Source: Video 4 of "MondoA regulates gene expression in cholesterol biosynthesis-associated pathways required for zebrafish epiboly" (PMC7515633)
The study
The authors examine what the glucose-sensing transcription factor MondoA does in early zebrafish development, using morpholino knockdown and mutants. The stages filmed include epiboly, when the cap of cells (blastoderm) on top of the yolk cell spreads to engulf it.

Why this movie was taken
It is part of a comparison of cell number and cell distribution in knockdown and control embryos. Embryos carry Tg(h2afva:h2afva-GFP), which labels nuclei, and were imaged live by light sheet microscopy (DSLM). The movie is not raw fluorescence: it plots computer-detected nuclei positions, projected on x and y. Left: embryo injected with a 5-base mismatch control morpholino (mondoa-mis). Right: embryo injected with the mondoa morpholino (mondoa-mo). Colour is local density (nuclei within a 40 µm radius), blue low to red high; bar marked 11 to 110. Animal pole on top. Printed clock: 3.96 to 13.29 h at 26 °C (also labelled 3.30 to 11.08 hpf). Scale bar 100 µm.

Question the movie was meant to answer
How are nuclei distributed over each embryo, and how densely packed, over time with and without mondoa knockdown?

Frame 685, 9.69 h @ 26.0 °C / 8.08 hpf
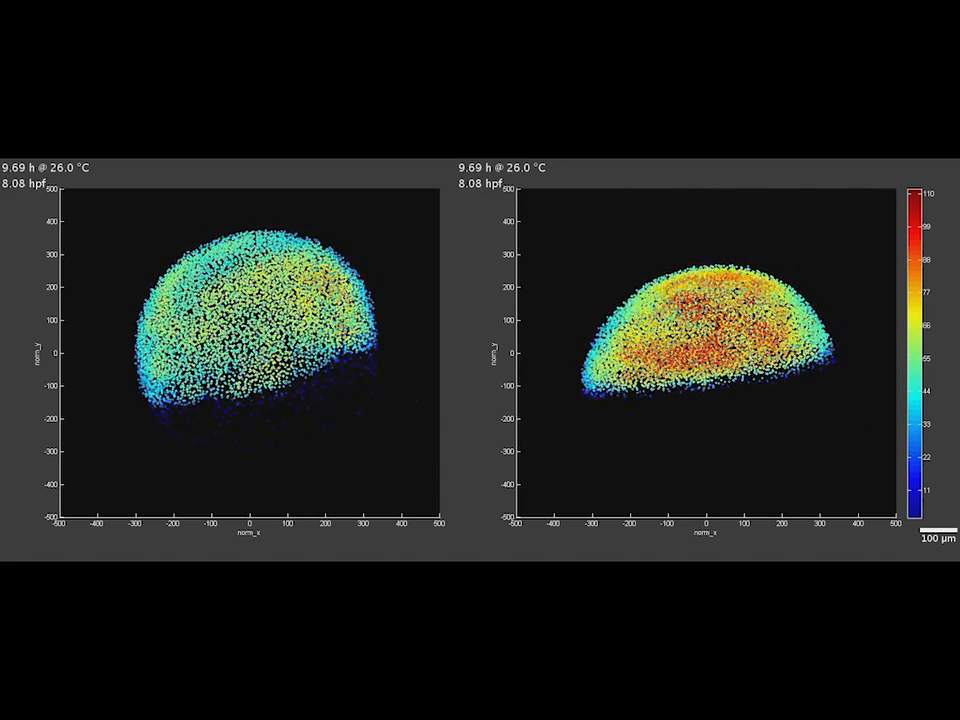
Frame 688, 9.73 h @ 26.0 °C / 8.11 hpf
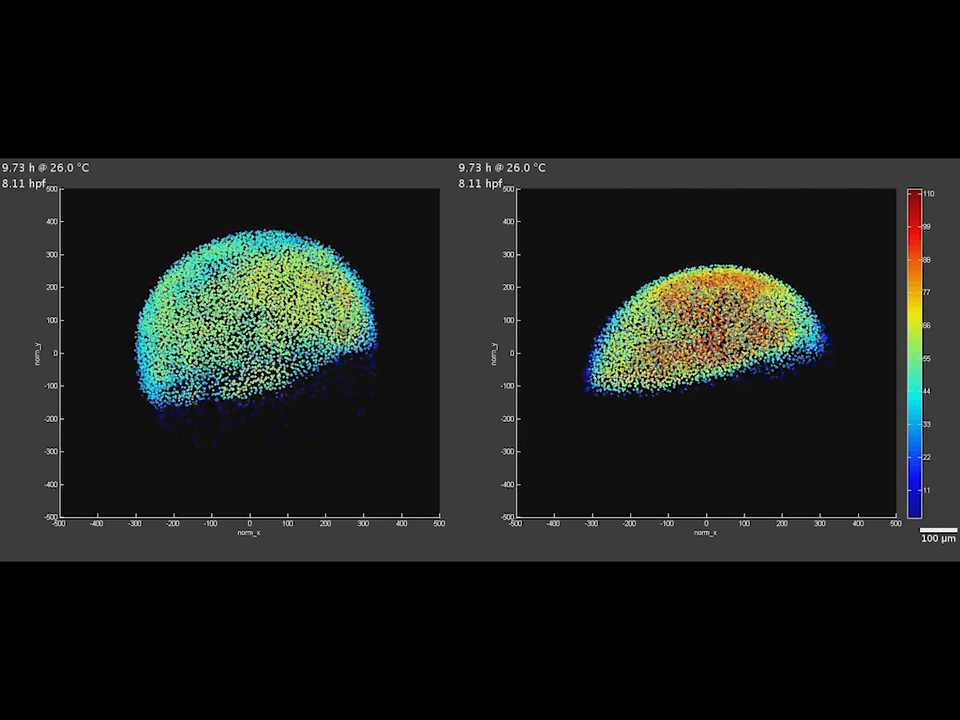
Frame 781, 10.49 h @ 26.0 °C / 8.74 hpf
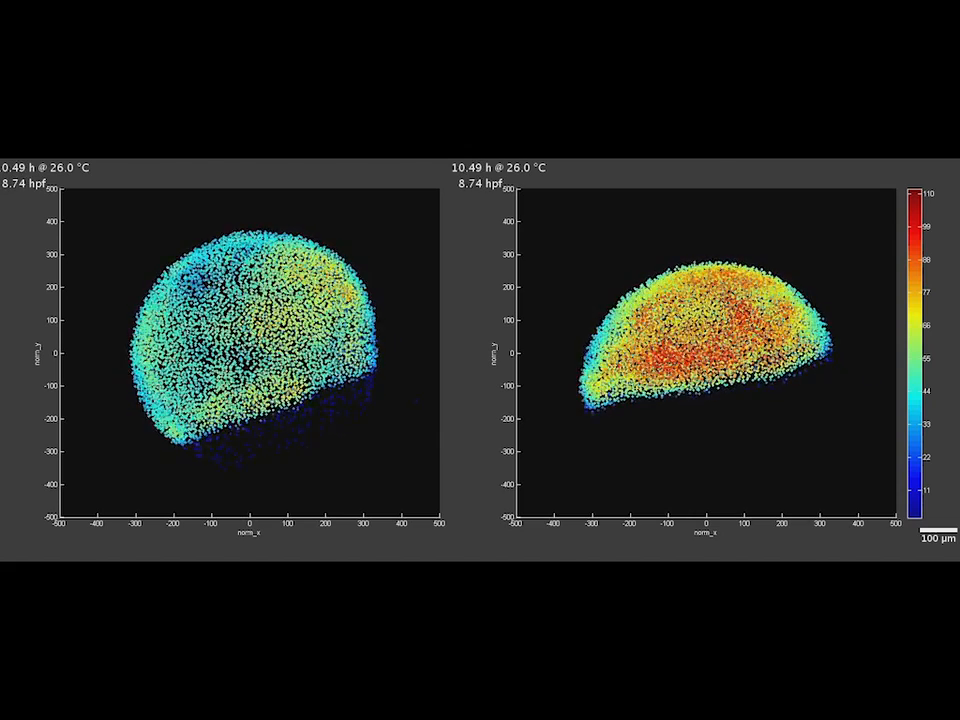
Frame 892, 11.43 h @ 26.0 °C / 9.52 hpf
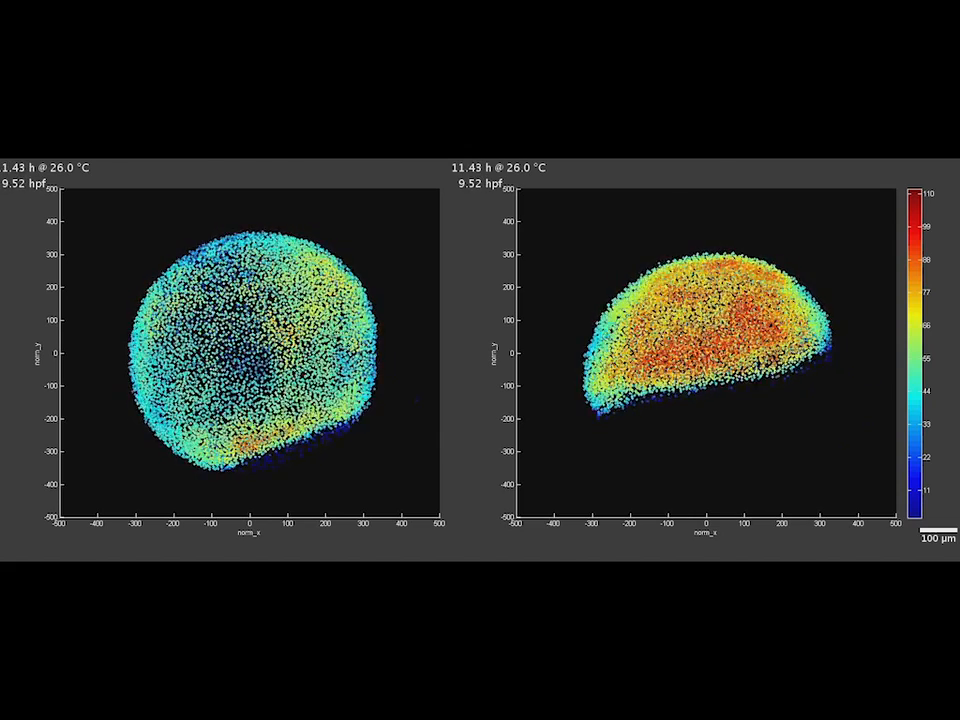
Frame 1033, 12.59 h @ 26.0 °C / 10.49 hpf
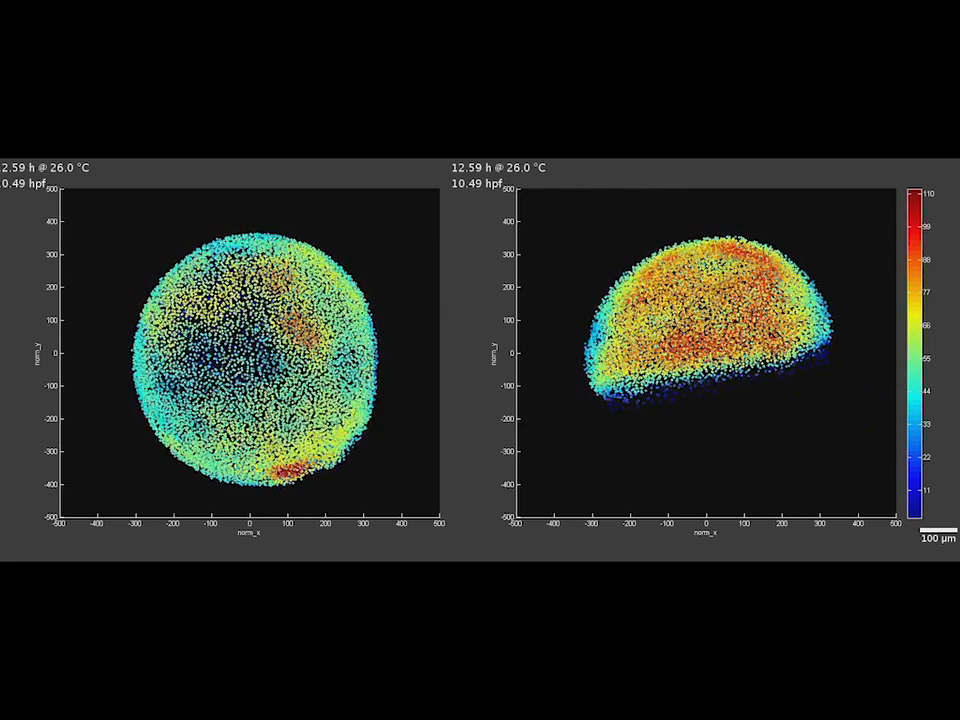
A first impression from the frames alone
Knockdown density stops rising at about 8 hpf although the cap scarcely spreads for the next three hours. Seen: most counts climb to about 60-80 by 8.08 hpf and remain there to 11.08 hpf, while coverage stays near 60-64%. The control over the same period covers much more yolk without an overall fall in density, which suggests it keeps adding nuclei, although thinning could contribute. Inference: if knockdown cells still divided in a confined cap, density should rise. The plateau could mean crowding-linked slowing of division, cell loss, or added volume as the animal pole rises. Merged detections at high density are a competing explanation.

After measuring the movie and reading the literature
Arrested embryo's cell count stalls late, not early
In the one zebrafish embryo filmed without MondoA, nuclear crowding levels off at about 8 to 9 hours while cells are still being added and the arrested cap is swelling; the detected cell count itself stalls only one to two hours later, as the paper's own graph shows, for a reason these movies do not reveal.

The reader saw that crowding in the mondoa knockdown stops rising at about 8 hpf while the cap stays put, and asked whether cells stop dividing, die, or gain room. Only one knockdown and one control embryo can be measured for this, and no test available here identifies the cause of the later stall.

Measured against the movie's colour bar, the levelling is real but softer than described. Mean local density climbs from 41 to 65 between 5.3 and 8.1 hpf, creeps to about 69 by 9.5-10 hpf, then slips to about 65. A stricter reading gives the same shape, shifted upward. Colour saturation does not explain it.

The fixed container is the weak premise. The margin advances little in angle, but the cap bulges: from 8.1 to 11.1 hpf its height increases from 444 to 566 um, projected area by 31% and estimated outer surface by 18%. The paper's counts (Fig 3A, read by eye) rise from about 8,900 at 8.1 hpf to about 10,750 near 10.2 hpf. Nuclei per unit surface therefore rise about 10% and fall back, near the measured density course. Thus the density plateau is not a halt in cell addition. That swelling accommodates the new nuclei is an inference, because thickness was not measured.

A stall in the detected count comes later. After about 9.5-10 hpf the knockdown curve flattens and dips while the control continues to about 13,200. Fig 3A shows this; the text says that numbers are similar and cells continued to divide. That fits until about 9.5 hpf and does not address the last 1.5 hours.

The cause is open, and the evidence conflicts. Bright compact nuclei rise in the knockdown from about 18 to 42 per 1000 spots and halve in the control, but another measure shows no rise. Followed over time, late bright episodes last about as long in both embryos: 38% of 450 in the knockdown and 38% of 484 in the control last 14 min or more. This supports neither a specific mitotic delay nor persistent dead nuclei. New bright episodes do not decline in the knockdown, which is mild evidence against slowed division. A different knockdown embryo, at 28 C, falls apart at about 11.4-11.8 hpf and its control does not, so early deterioration is the leading guess, at about 40%. Undercounting in a thick cap remains possible.

Cell counts that start above control and end below were already reported for oep. The result is mostly ordinary: a plotted but unremarked plateau, with a modest caution about the paper's proliferation claim.

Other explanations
Crowding-linked slowing of division: about 10% as cause of the 8 hpf plateau, because counts climb until about 9.5-10 hpf; about 20% for the late stall. New bright episodes per 1000 detected spots per hour do not fall in the morphant (179, 187, 216 at 7.5-8.2, 9.0-9.7 and 10.3-11.0 hpf), while the control's fall (326, 230, 156) although its count keeps rising. This speaks against slowing if the spots are mitoses, but the control shows that the measure does not track division reliably.
Merged or missed nuclei in a thick cap: about 30% for the late stall. For: Kobitski et al. say segmentation may be reduced at high density; morphant contrast falls from 0.195 to 0.182 while the control stays near 0.19-0.20; my own peak count also flattens in the morphant (1,694 to 1,768 from 9.3 to 11 hpf), sharing the weakness. Against: mean density is stable or falling when the count stalls, and the control holds local spots near 99-105.
Display saturation: rejected; bar reaches 110, morphant 90th percentile about 83-88.
Yolk nuclei scattering vegetally: possible small contribution, not counted.

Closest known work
PMC7515633 (source, opened): same embryos; Fig 3A draws the count plateau. Not plotted: density over time beside cap growth.
PMC5390106 Kobitski 2015 (opened, matching passages): nearest outside paper. Nuclei counts by the same type of microscope in wild type and oep, which has more cells early and fewer late; oep epiblast count does not rise beyond about 10-11 hpf. Differs: another gene, and no link between density plateau and cap swelling in the passages read. Warns of reduced segmentation at high density.
PMC2680843 Webster 2009 (opened, matching passages): Ogt/Oga changes cause more cell death from 8 hpf, and Ogt overexpression delays epiboly and lowers cell number. No density maps in the passages read.
PMC2652113 betty boop (search abstract only, not opened): epiboly defect with yolk bursting.
Left as new: only the pairing of density and cap size for one embryo, which qualifies the paper's wording.

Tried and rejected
Video 3 colour inversion failed on isolated dots. First raw-movie area was cropped at the animal pole; repeated with a wider window that still touches the top late. Fixed-window nucleus count flattens near 260 in both embryos, partly a resolution limit. One sharpness measure showed no late rise in bright spots, a neighbour-normalised one did. Lifetime tracking crashed once, was rerun, and did not distinguish the embryos; median 8 min in the morphant and 10 min in the control late, simple nearest-neighbour links at 2-min steps. Video 7 peaks: morphant rises 480 to 997 by 11.4 hpf, edge only, many frames frozen; no sign of an 8 hpf stop there.

